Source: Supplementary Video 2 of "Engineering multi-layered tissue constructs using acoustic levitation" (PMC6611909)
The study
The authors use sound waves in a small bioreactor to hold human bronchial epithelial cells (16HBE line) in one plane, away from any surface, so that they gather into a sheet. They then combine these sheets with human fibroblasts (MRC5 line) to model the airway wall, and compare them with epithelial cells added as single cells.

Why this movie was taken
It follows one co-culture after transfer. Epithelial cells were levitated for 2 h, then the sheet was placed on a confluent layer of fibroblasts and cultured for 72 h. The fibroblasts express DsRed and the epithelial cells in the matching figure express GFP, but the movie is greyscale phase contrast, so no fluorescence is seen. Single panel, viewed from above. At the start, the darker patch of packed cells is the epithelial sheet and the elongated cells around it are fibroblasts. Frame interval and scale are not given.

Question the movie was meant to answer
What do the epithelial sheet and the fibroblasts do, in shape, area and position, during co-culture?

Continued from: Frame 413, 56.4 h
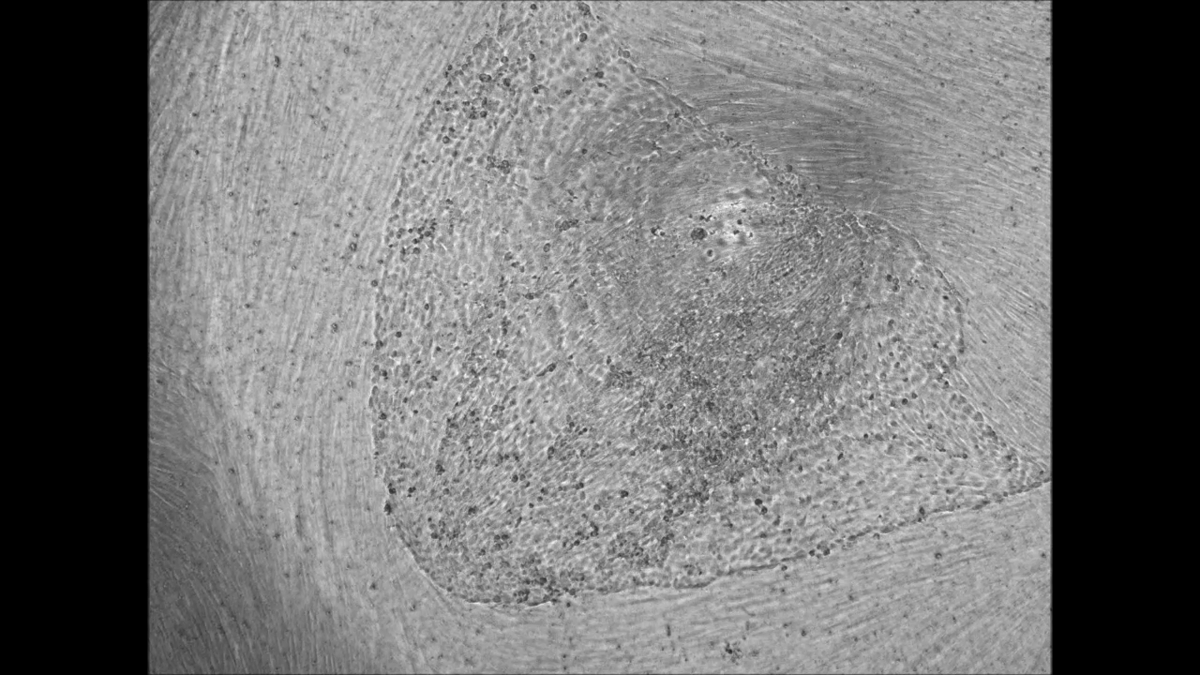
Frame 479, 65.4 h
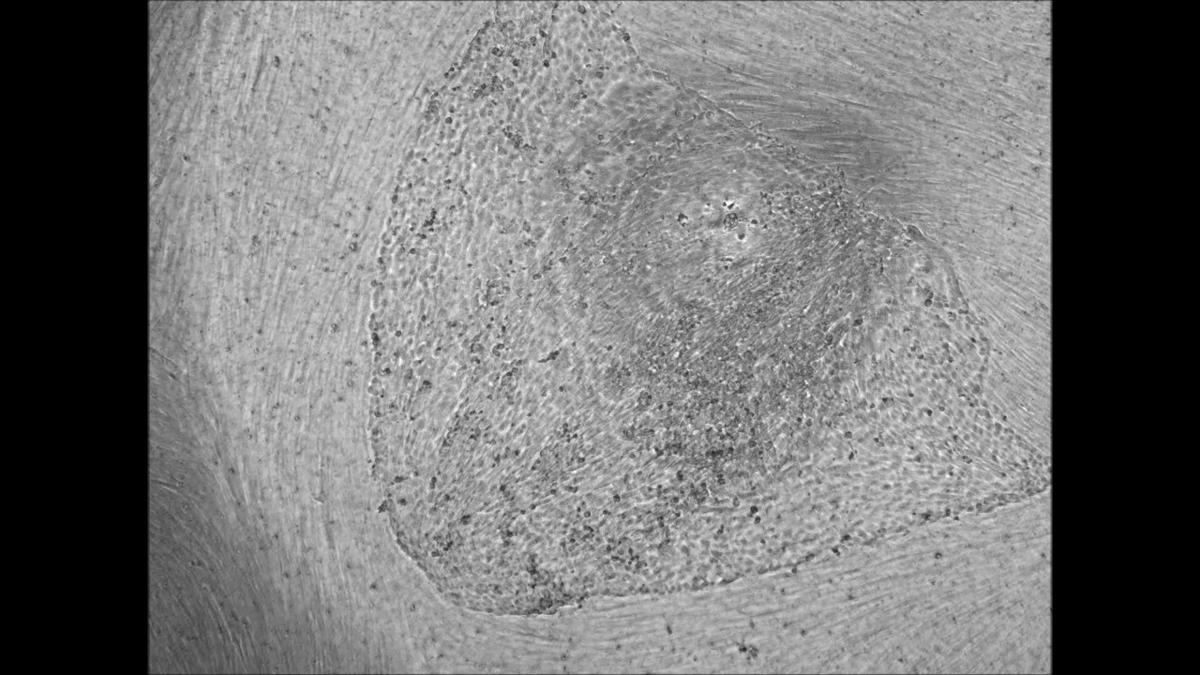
The epithelial sheet is still spreading over the fibroblast whorl, but only slowly, with visible area up by perhaps 5–7%. Its whorl-facing front moves outward by one to two cell widths across the fibroblast bands, and the larger lobe's bulge by about two, shallowing the recess before the converging-fibroblast corner. Both advance gradually and remain continuous, and rows of cells behind the front move outward with it, as expected of collective crawling with cell junctions intact. The outer and lower margins beside parallel fibroblasts stay almost still.

The dark fibroblast bands keep their position as the front crosses them, and similar bands continue inside the outline, so overriding now looks more likely than displacement.

Over the whorl's centre, the pale patch dims and shrinks. A ball of round cells beside it is carried about three cell widths onto it, toward the advancing front, as expected if a moving epithelial layer lies over the patch, although the ball could be moving by itself. Its round cells could be dead, extruded or poorly attached. The larger lobe's core thins at its upper end into fine, aligned streaks but remains piled lower down, so unpiling probably still supplies some area. Division remains unidentifiable.

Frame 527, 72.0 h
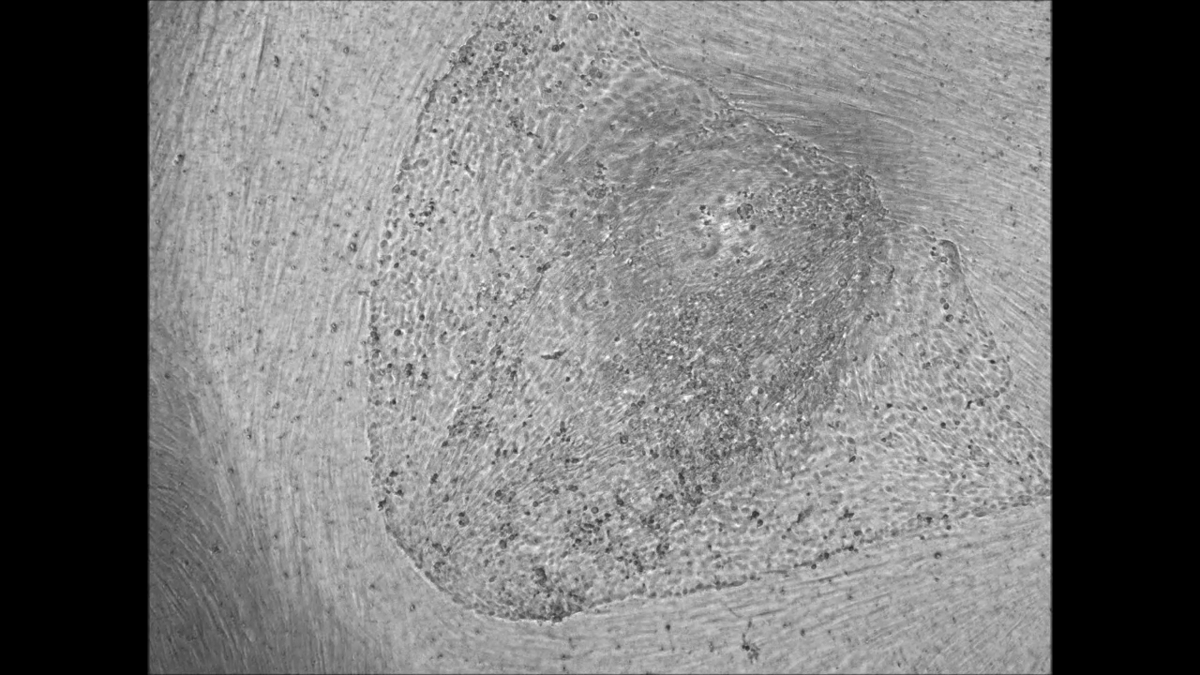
The epithelial sheet ends the 72 h still intact and barely spreading, with visible area up by only about 3%, although this interval is shorter than the last. Its whorl-facing front gains about one cell width and the larger lobe's bulge one to two, a steady creep consistent with collective crawling. The two advance on either side of a small indentation, perhaps where a fibroblast ridge or local tension holds the edge back. The outer and lower margins, parallel to their fibroblasts, barely move.

The larger lobe's core remains dense, but its streaks line up into an arc around the whorl and its border with the flat sheet sharpens. Piled cells are probably aligning with the whorl below, though crowded or contracting fibroblasts beneath could add to the density. Clearer cobblestone cells over dark bands on the whorl's upper flank further support overriding.

The pale patch persists with its round cells, so its earlier dimming did not erase it, and the ball of cells is carried on past its middle. The initial compaction has thus been reversed without visible loss of cohesion, probably through substrate adhesion and flattening; the contribution of division remains unresolved.

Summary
Two forces probably compete in this system: junctions and actomyosin hold the epithelial cells together, while adhesion to the fibroblasts pulls them flat. The movie shows shape and motion, so these mechanisms are inferred. At 0 h the raft was two lobes of round cells joined by a narrow bridge. It shrank by about 6% over the first 1.6 h, and its whorl-facing rim rolled into a dense cord by about 4 h, while the smaller lobe began spreading from about 2–3 h. By 5.2 h the raft was already slightly larger than at the start, and by 11 h the cord had broken up. Spreading was fastest between about 5 and 20 h, when the smaller lobe became largely cobblestone, probably as piled cells flattened. The notch between the lobes then filled, mainly from the smaller lobe's side, and they formed nearly one sheet by 47 h. Visible growth slowed to about 8% per nine hours around 47–56 h and 3% in the last 6.6 h. The sheet advanced furthest along fibroblast streams, yet also crossed the whorl. Fibroblasts stayed confluent and aligned, and uncovered ones stayed almost in place.

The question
The movie answers this partly. For the epithelium the answer is clear: it shrinks slightly, then spreads as one cohesive sheet. Its visible area ends roughly fourfold larger, a minimum because two corners leave the field. It stays roughly where it landed, growing outward unevenly (0, 5.2, 29.3, 47.4 and 72.0 h). The two-lobed outline becomes one broad, smoother shape. The fibroblasts mostly hold still: the whorl's uncovered bands move less than half a cell width per nine hours and turn only slightly on their far side. Epithelium probably overrides them, since it advances while they stay put and bands continue inside its outline at 47.4–72.0 h. The authors' legend likewise describes collective migration giving two discrete layers, but this phase-contrast movie cannot prove layering. Their legend also names growth; division's contribution is unresolved here.

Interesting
First, the raft contracts and rolls up before it spreads, like a switch from dewetting to wetting, which in other epithelia reflects cell cohesion and contractility against adhesion to the substrate (PMC11378474). Cells may need hours to build integrin contacts or matrix. The sequence is certain, the cause a guess. Blocking integrin β1, E-cadherin or myosin II should shift its timing.

Second, the sheet extends pointed corners along fibroblast streams at three to four cell widths per nine hours or more, but its lower edge, parallel to its fibroblasts, gains only about one, and its outer edge nearly stops after about 22 h. Corneal epithelial sheets on grooved silk show a similar threefold loss of migration efficiency across the grooves (PMC3504005). I am fairly confident of the correlation, less of contact guidance. Rafts on decellularised matrix from aligned fibroblasts would separate matrix cues from live traction.

Third, the whorl's centre keeps a pale patch with round cells through 72 h, while dense epithelium arcs around it. The patch was pale before the epithelium arrived, and a ball of cells is later carried across it, so a fibroblast core under a covering sheet is likelier than a gap. Elsewhere, extrusion is linked to defects in cell alignment (PMC11378474), so the round cells could be extruding there, with low confidence. Confocal stacks of GFP and DsRed, with caspase-3 staining, would test this.

